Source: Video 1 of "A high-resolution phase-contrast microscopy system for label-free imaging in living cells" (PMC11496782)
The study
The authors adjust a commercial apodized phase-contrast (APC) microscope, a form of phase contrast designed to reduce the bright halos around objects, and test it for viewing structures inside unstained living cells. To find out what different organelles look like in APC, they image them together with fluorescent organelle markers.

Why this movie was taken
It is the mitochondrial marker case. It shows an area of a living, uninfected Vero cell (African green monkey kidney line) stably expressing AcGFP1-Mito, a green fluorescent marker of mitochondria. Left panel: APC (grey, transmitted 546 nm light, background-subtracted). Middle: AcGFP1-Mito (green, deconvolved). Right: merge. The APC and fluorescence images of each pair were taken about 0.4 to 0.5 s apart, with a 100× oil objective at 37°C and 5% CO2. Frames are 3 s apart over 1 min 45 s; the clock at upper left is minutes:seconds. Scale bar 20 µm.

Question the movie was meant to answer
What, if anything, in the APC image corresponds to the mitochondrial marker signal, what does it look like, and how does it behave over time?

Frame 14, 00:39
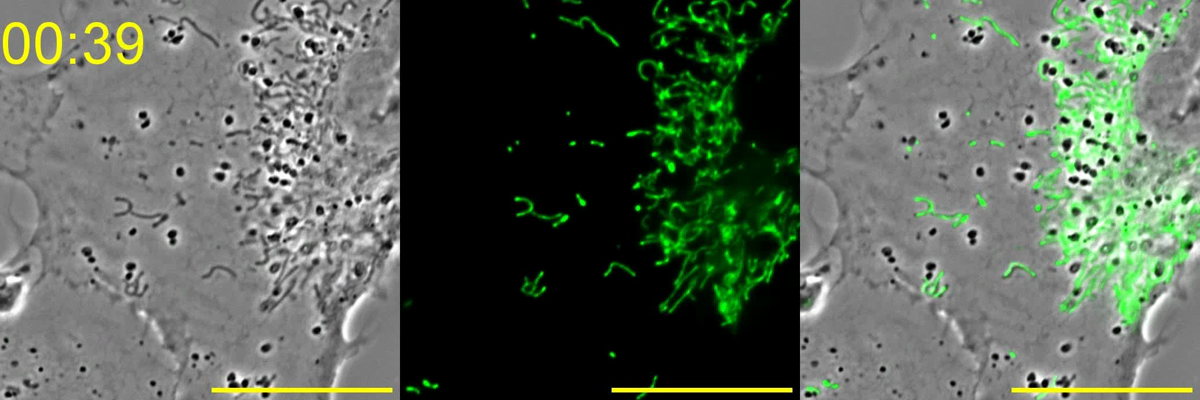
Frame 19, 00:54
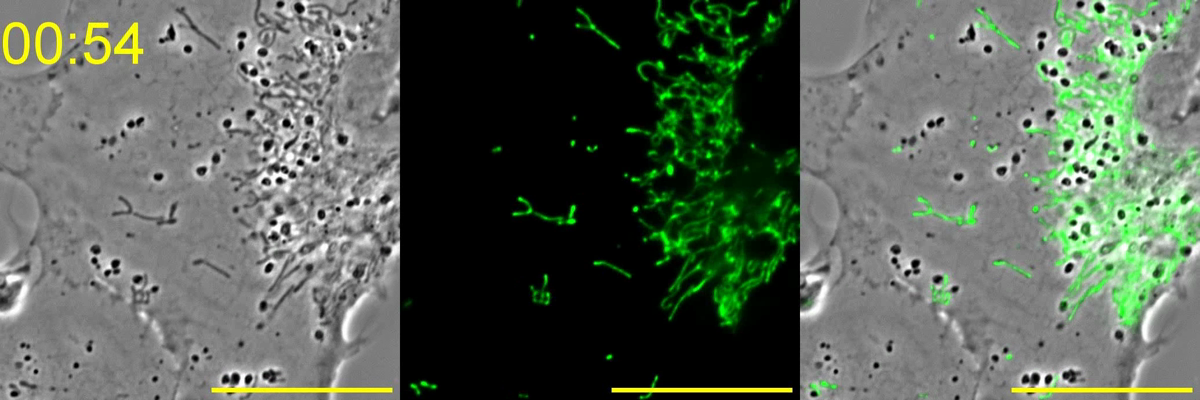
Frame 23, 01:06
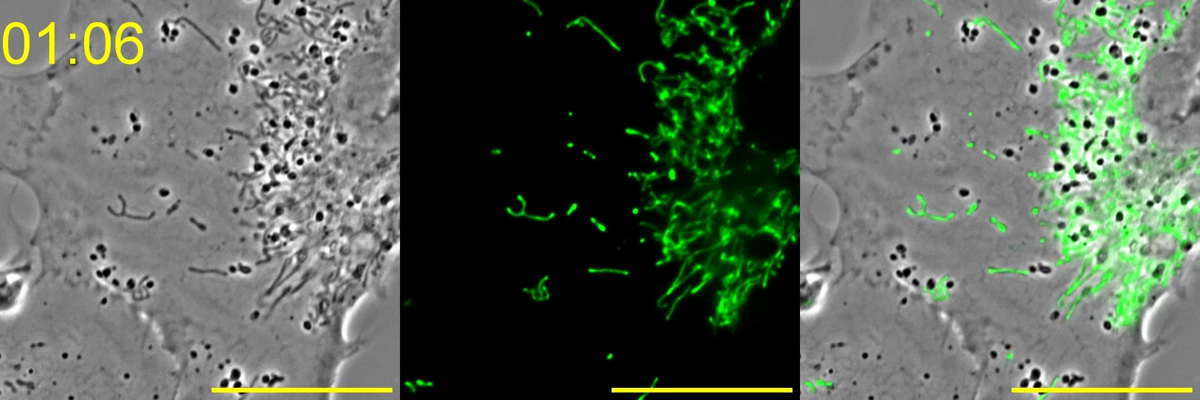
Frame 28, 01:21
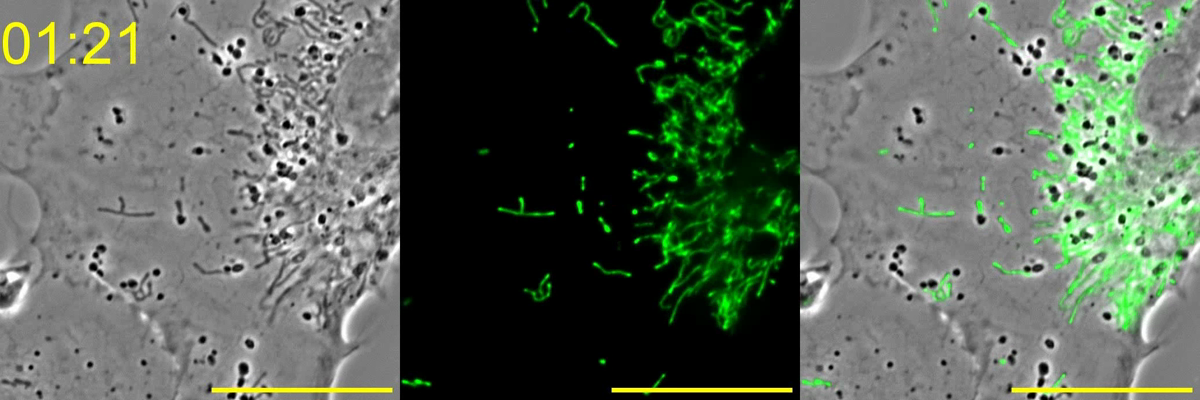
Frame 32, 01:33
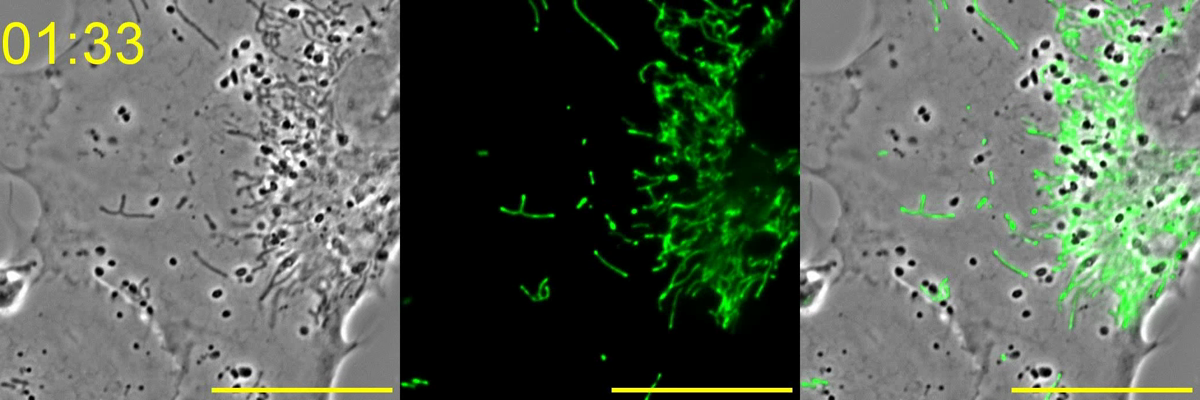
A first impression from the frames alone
Isolated mitochondrion repeatedly bends near its outer end, away from the granules, as if it has a recurring hinge. Seen: after straightening, the roughly 5 µm mitochondrion bends again and again. At 00:39, 00:42, 00:51, 01:24 and 01:42 the sharpest bend is toward the end facing away from the network. At 00:45-00:48, 01:00 and 01:18 the bend is more central or S-shaped. Granules mostly visit the opposite, inner end. Inference: this fits a fixed weak point or anchor near the outer end (a constriction, an ER or cytoskeletal contact, or a docked motor), with compression from the inner side, better than granules nudging the bent part directly. The notes describe the buckling but not where the bend recurs. Other causes: motors pulling both ends, or a bent microtubule carrying the mitochondrion. Outer and inner ends can only be tracked by position, because no internal mark is visible.

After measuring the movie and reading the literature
One mitochondrion often bends at one spot
In 9 of the 13 frames in which one free 4.7-micrometre mitochondrion was strongly bent after 39 seconds, the main bend lay about one third of the way from its outer end, but in none of 8 such frames before that, so this is a temporary preference of unknown cause in a single mitochondrion, not a proven hinge.

An isolated mitochondrion lies in thin cytoplasm beside the dense network. The first reader saw it bend repeatedly near its outer end and proposed a hinge. Tests for a hinge mostly came out against a permanent one, and none could identify a cause: no cytoskeleton or ER is labelled.

The observation holds. I traced the centreline in all 36 fluorescence frames; length stays 4.5-4.9 um and the ends can be followed. From 00:39 on, 9 of 13 strongly bent frames have the main bend 0.30-0.39 of the way from the outer end, in about four bouts with straightening between, first bent one way and later the other. All five frames the reader named agree. The result does not depend on smoothing. The remaining four, frames 16, 21, 24 and 25, bend elsewhere. In phase contrast 3 of 8 traceable frames show the site, and a sharp V is visible at frame 27.

The interpretation holds only in part. A fixed weak point should fold whenever load is high. In frames 1-12, 0 of 8 strongly bent frames use the site; the most folded, frames 1-2, bend at the middle. Fluorescence shows no neck there, and the site moves as much as its neighbours. The outer-half excess is 77% in frames 14-36 (p 0.024) but 63% and not significant over the whole movie (p 0.125). Granules are not needed, as none is near in frames 14-18.

I keep a temporary local preference, perhaps an attachment or load point, at about 40% (inference). Plain fluctuation with memory is as likely. Shape is still correlated at 12 s, so the frames amount to about two epochs, and the null p rises from 0.0003 to 0.026 with assumed memory, in a window chosen after viewing. The bend scatters less along the organelle (0.16 um) than in the image (0.36 and 0.50 um), but those frames were selected by site, so this is weak support. In other movies 0 of 2 traced mitochondria keep one site.

The source paper describes mitochondria only as dark lint-like structures; Fig. 2A and Supplementary Fig. 1A show a straight one. Cytoskeleton-driven mitochondrial bending with transient tethering is known (PMC10008531). What is left as new is one mitochondrion returning to one bend site for about a minute: a small lead, not a mechanism.

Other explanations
1. Ordinary cytoskeleton-driven shape fluctuation with memory, no special site (about 40%, not separable from the reading kept). FOR: signed curvature is still correlated at 12 s (0.26; 0.54 at 3 s), so the data are about two epochs and a chance match of site is plausible; p rises to 0.026 with long memory; window chosen after viewing; absent in f1-12 and in 2 of 2 other mitochondria. AGAINST: 9 of 13 within a tenth of the length, straightening in between. A form of this, riding a moving bent microtubule, is untested as none is labelled; one fixed curved track fits poorly because the bend reverses sign.

2. Stiff or thick outer end with the bend at its boundary (about 7%). FOR: outer 0-0.2 is 1.3-1.5 times mean GFP and looks thick in APC f19. AGAINST: inner end is equally bright; the boundary is at 0.2-0.25, where bends form a separate group (0.15-0.19).

3. Permanent weak point (about 5%): see tests a and b.

4. Granules pushing the bent part (about 3%). AGAINST: none near in APC f14-18; later ones are mainly at the inner end (by eye). FOR: at f27 one passes about 1 um from the bend. Compression by granules from the inner side is likewise not needed in f14-18.

5. Tracing, end swap or display artefact (about 2%). AGAINST: steady length, ends followed, bends seen by eye in both channels.

Remainder: unknown.

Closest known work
PMC10008531 (opened at the curvature and shape-fluctuation passages) is the nearest. Same: elongated mitochondria traced as curvilinear filaments, curvature over seconds to minutes, microtubule jitter passed to mitochondria, transient tethering inferred, fluctuations reduced by nocodazole and raised by F-actin loss. Differs: mean curvature per organelle and ensemble shape classes, Xenopus melanocytes; recurrence of bends at one material point not in the passages read. Left as new: only that bends in one mitochondrion returned to one site for about a minute.

PMC6013701 (opened): rod-like mitochondria shorten in retrograde transport because end motors carry unequal load; length change, not bend position.

PMC10998583 (search result only, not opened): fission by tensile force. PMC12914761 (search result only, not opened): apodized phase contrast, heterogeneity of mitochondria.

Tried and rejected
End swap (displacement test). Smoothing artefact (peak stays 0.32-0.36). Neck at the bend (not seen in GFP; width uninformative at 0.39 um). Anchor at the bend (no mobility minimum). Permanent hinge (0 of 8 in f1-12). Material-v-image scatter as proof of a travelling site: withdrawn as proof, since the frames were selected by site. Automatic APC trace: f13-20 only, 3 of 8 at the site; failed when granules touched the inner end. Video 5 thin mitochondrion: untraceable (1 frame). Other mitochondria of the main movie: viewed, not traced, as they branch, fuse or touch. Video 5 trace f22 and video 3 trace f1 run into granules and are ignored.

